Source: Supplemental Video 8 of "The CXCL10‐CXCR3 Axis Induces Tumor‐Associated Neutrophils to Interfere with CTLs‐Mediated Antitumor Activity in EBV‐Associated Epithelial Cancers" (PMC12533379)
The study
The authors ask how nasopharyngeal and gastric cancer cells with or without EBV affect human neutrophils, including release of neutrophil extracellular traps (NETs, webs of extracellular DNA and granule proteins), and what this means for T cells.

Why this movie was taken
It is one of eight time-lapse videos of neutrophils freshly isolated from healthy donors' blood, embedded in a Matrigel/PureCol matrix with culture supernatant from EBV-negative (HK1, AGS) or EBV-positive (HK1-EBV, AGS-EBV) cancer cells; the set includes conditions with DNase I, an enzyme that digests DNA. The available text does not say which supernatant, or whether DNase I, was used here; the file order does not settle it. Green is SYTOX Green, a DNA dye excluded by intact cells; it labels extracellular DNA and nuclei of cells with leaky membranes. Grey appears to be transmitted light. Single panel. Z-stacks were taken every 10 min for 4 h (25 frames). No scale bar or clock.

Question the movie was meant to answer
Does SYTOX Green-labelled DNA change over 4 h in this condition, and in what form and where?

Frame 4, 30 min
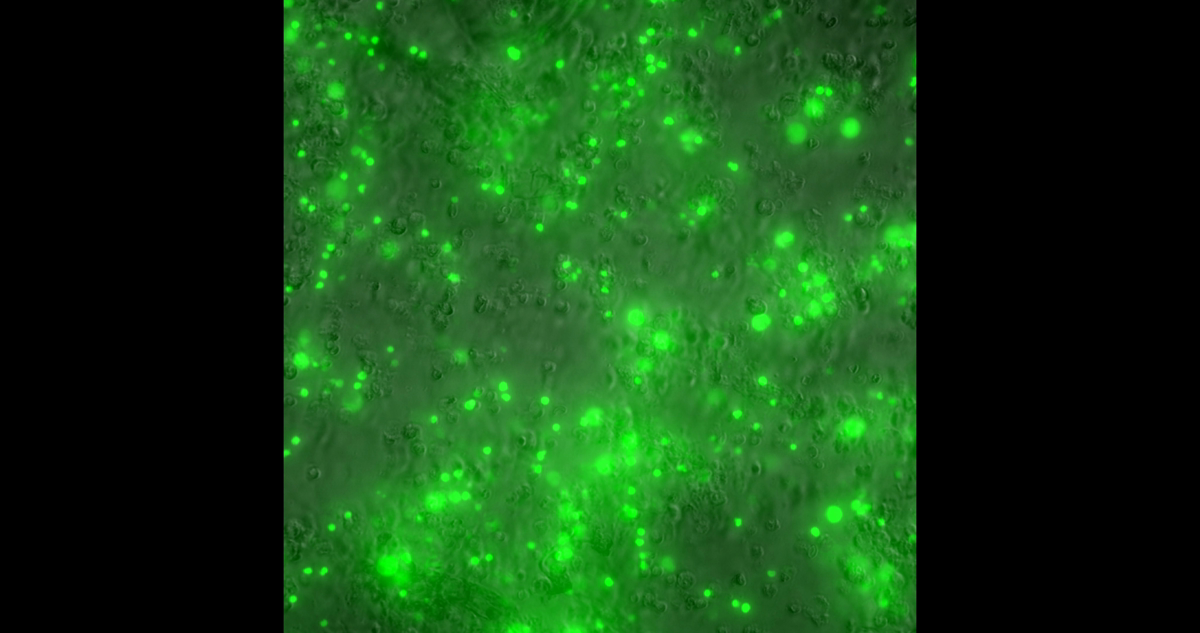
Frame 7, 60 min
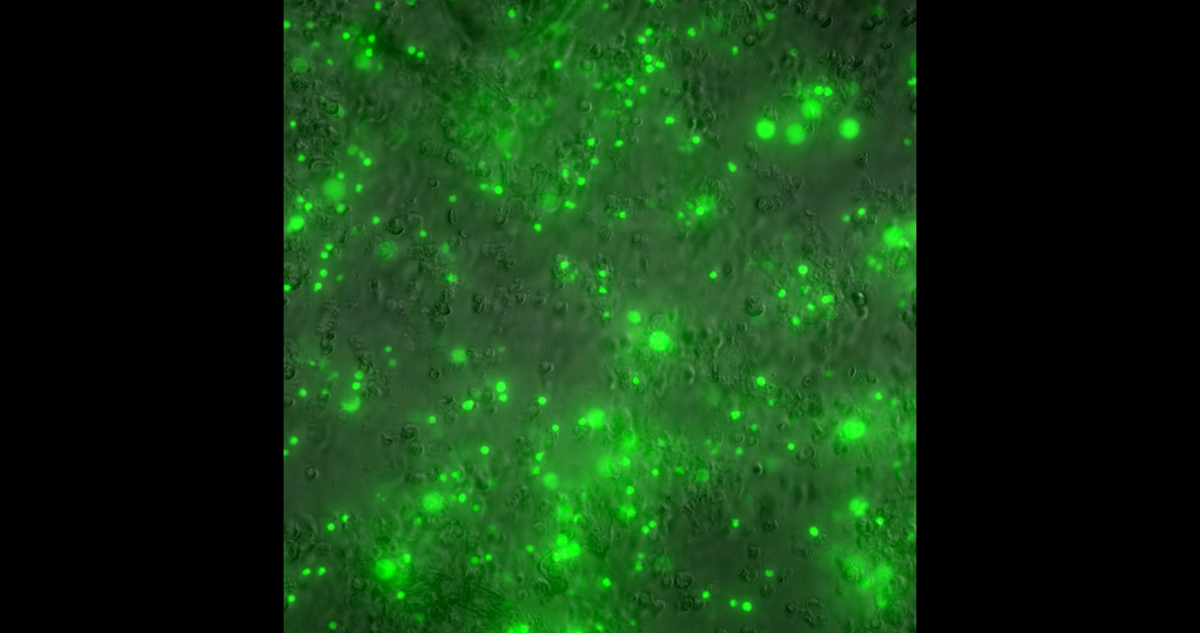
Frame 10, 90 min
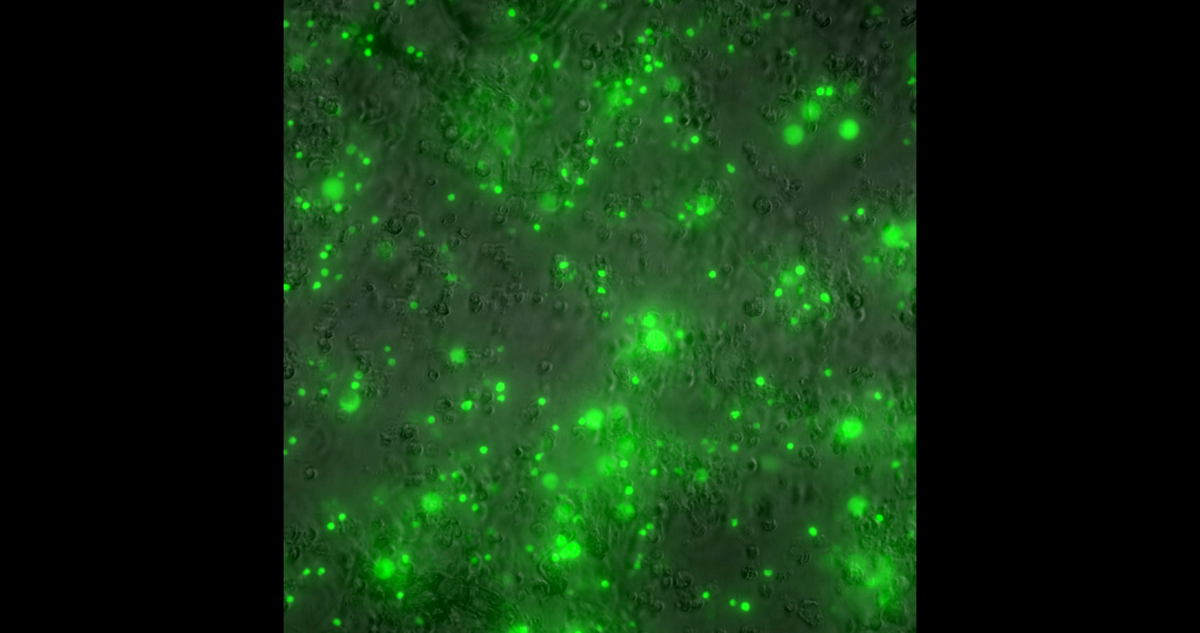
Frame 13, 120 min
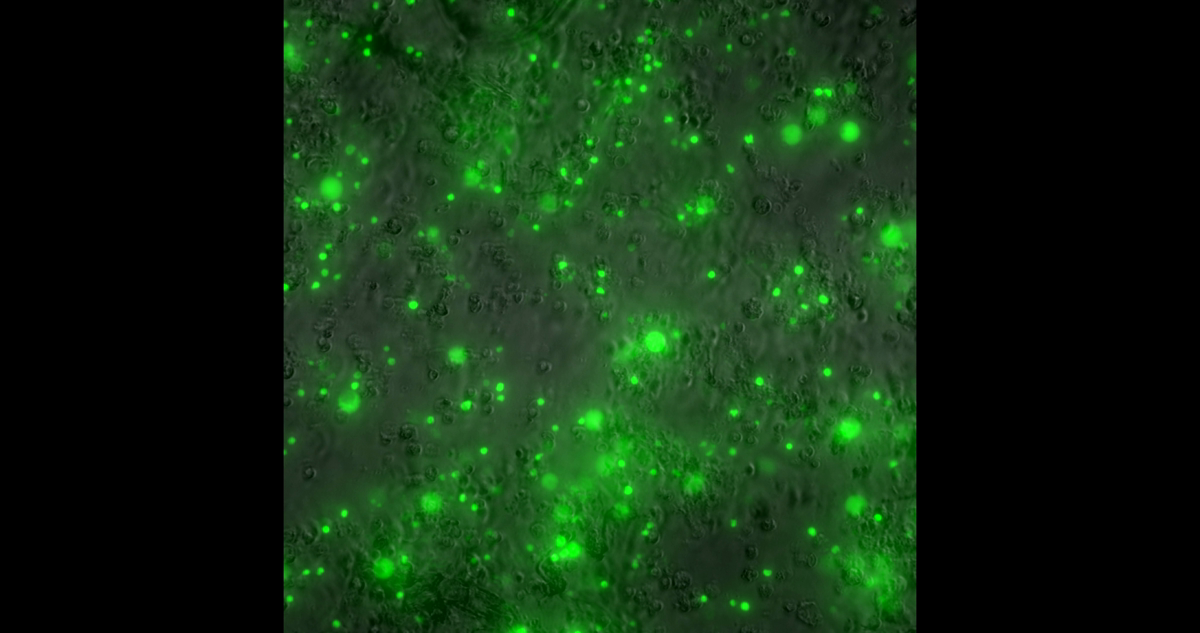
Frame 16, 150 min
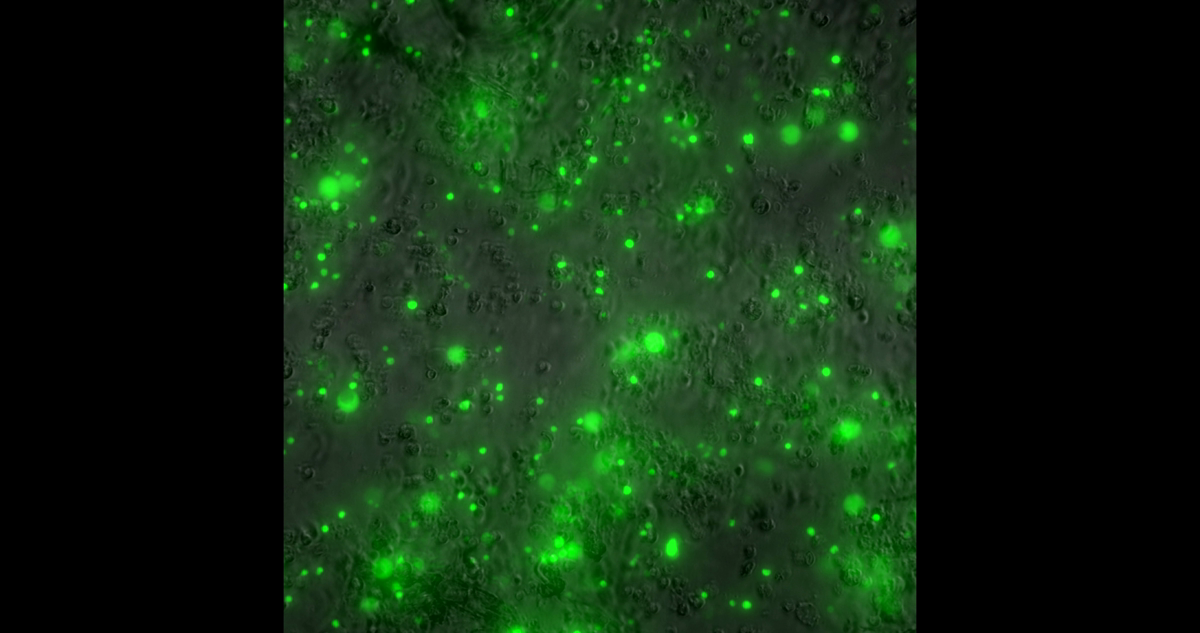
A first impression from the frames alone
How tightly chromatin is packed appears to set how long exposed DNA lasts: swollen bodies vanish in 10-30 min while adjacent condensed nuclei keep their signal. Seen: large smooth SYTOX-positive bodies appear within one 10-min step, become ragged clouds and disappear, while compact nuclei next to them stay bright. The elongated body first seen at 150 min dims as a whole and is gone by 170 min. Known: SYTOX needs a leaky membrane or extracellular DNA, and open chromatin is generally more accessible to nucleases. Inference: swollen DNA is digested or dispersed selectively. Bleaching or a focus shift should also have affected the neighbours. If general, endpoint SYTOX counts would miss much of the chromatin exposed during the assay.

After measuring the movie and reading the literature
Suddenly exposed neutrophil DNA fades within 30 minutes
In this movie 27 of 32 large balls of neutrophil DNA that lit up suddenly lost most of their signal within half an hour while small dense nuclei nearby stayed lit, but some other large balls lasted for hours, so size alone does not tell which will fade, and the cause was not tested.

The cause of this fading cannot be tested here: the well's DNase status is unlabelled, and there are no membrane markers, inhibitors or raw z-planes. What can be settled is the behaviour.

A neutrophil releasing a NET swells its chromatin and then bursts (PMC6138659). SYTOX sees the DNA only when the membrane leaks. In Video 8, large smooth bodies appear between two frames, become ragged and fade, at every place the first reader named. Of 32 such bodies of at least 200 px, 27 lost more than two thirds of their signal within 30 min. In a wider window 36 bodies kept a median 7% at 30 min, while about 90 standing compact nuclei kept 95-98%, with no abrupt loss in 1,828 compact body-steps. Abrupt large appearances number 27 forward and 5 in reversed time, which argues against focus drift. No halo spreads outward.

Packing as the rule is not established. Packing was not measured; area did not predict lifetime among newly lit bodies (p=0.21), and 11 of 20 newly lit small bodies also faded. Eight of nine displayed long-lived large bodies were still lit at 240 min, although they were picked for persistence and four may be out of focus. Sudden onset separates the groups better: 3/16 sudden against 29/32 gradual or standing large bodies kept over half at 30 min; in Video 7, 6/15 against 77/79. Standing bodies are survivors by selection, so this inflates the split.

Digestion of DNA exposed by rupture is the likeliest cause (0.6, inferred). Loss is faster than in Video 7 (27/32 against 14/31), but that difference disappears for bodies of 250 px or more (p=0.21). Falling overall signal in Videos 4, 6 and 8 hints at DNase I, but Video 6's four events faded slowly (36% left at 30 min), and 14 of 31 Video 7 bodies also faded. Dispersal or other nucleases may contribute. A leaky membrane that excludes the enzyme is possible (0.2) but unmarked.

The source says neutrophils explode and DNase I diminishes NETs, and Fig. 3 shows compact nuclei left at endpoint. Fig. S3A-C shows this experiment but would not open. Nearest known work, PMC4535789, says condensed necrotic chromatin needs cofactors to be digested. What is left as new is the live time course in single bodies. That a 4-h endpoint would miss many of these releases follows by inference; I did not count survivors at 240 min.

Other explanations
1. Enclosure rather than packing, 0.2 as main control: a leaky but unbroken membrane admits the small dye and keeps out the nuclease. For: onset predicts fate (3/16 vs 29/32; Video 7 6/15 vs 77/79); one slowly brightening body vanished in one step between frames 19 and 20. Against: standing bodies are survivors by selection, so the split is partly built in; 4 of 9 displayed may be defocused; abrupt late loss is rare (2 of 347 large body-steps; 0 in Videos 5-7), and that body may have floated off; no membrane marker.
2. Dispersal without digestion, 0.2: ragged clouds, fading also in Video 7; against, no halo at 36 px, though a dilute or out-of-plane halo would be missed.
3. Focus or z drift of the fading bodies, <0.05: against, stable neighbours and 27 vs 5 asymmetry; z-planes not available.
4. Bleaching, <0.05: against, compact nuclei keep 95-98%; but no bleaching control exists and open chromatin could bleach differently.
5. Dye limitation (5 nM), 0.1: could dim everything; hard to reconcile with 93% local loss beside unchanged neighbours.

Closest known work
Nearest: PMC4535789 (passages opened): serum nucleases degrade NETs and necrotic chromatin, and cofactors are thought to open normally condensed chromatin; measured by flow cytometry after 3 h. Left as new: only the live, single-body time course (27/32 gone in 30 min) next to persistent compact nuclei in one field.
PMC6138659 (passages opened): swollen chromatin ruptures the neutrophil membrane; same burst, no fate under nuclease in what was read.
PMC10285529 (passages opened): gradual permeabilisation before NET release; resembles the gradual class; no loss kinetics in what was read.
PMC9959986 (passages opened): time-lapse DNase digestion of DNA-histone meshes compared with NETs; bulk and hourly; suggests packing limits access.
PMC8323900 (passages opened): histone displacement helps DNase1 digest chromatin.
PMC5423591 (searched by word): nothing relevant found. 
PMC12533379 (source): endpoint DNase effect.

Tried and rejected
Size as predictor: Spearman p=0.21; large vs small p=0.05. Focus drift: 27 forward vs 5 reversed. Bleaching: compact neighbours stable. Dispersal halo: none to 36 px. Video 8 vs 7 size-matched: p=0.0009 at >=150 px, 0.007 at >=200, 0.21 at >=250, 0.51 at >=300 px. Sudden late loss of long-lived large bodies: only 2/347 steps. Video 6 as fast-fading DNase match: not seen (4 events). Not counted: how many burst bodies remain visible at 240 min, so the endpoint-undercount idea is inferred. Not run: onset test restricted to newly appearing bodies (call limit); raw z-planes, inhibitors and DNase labels do not exist here.

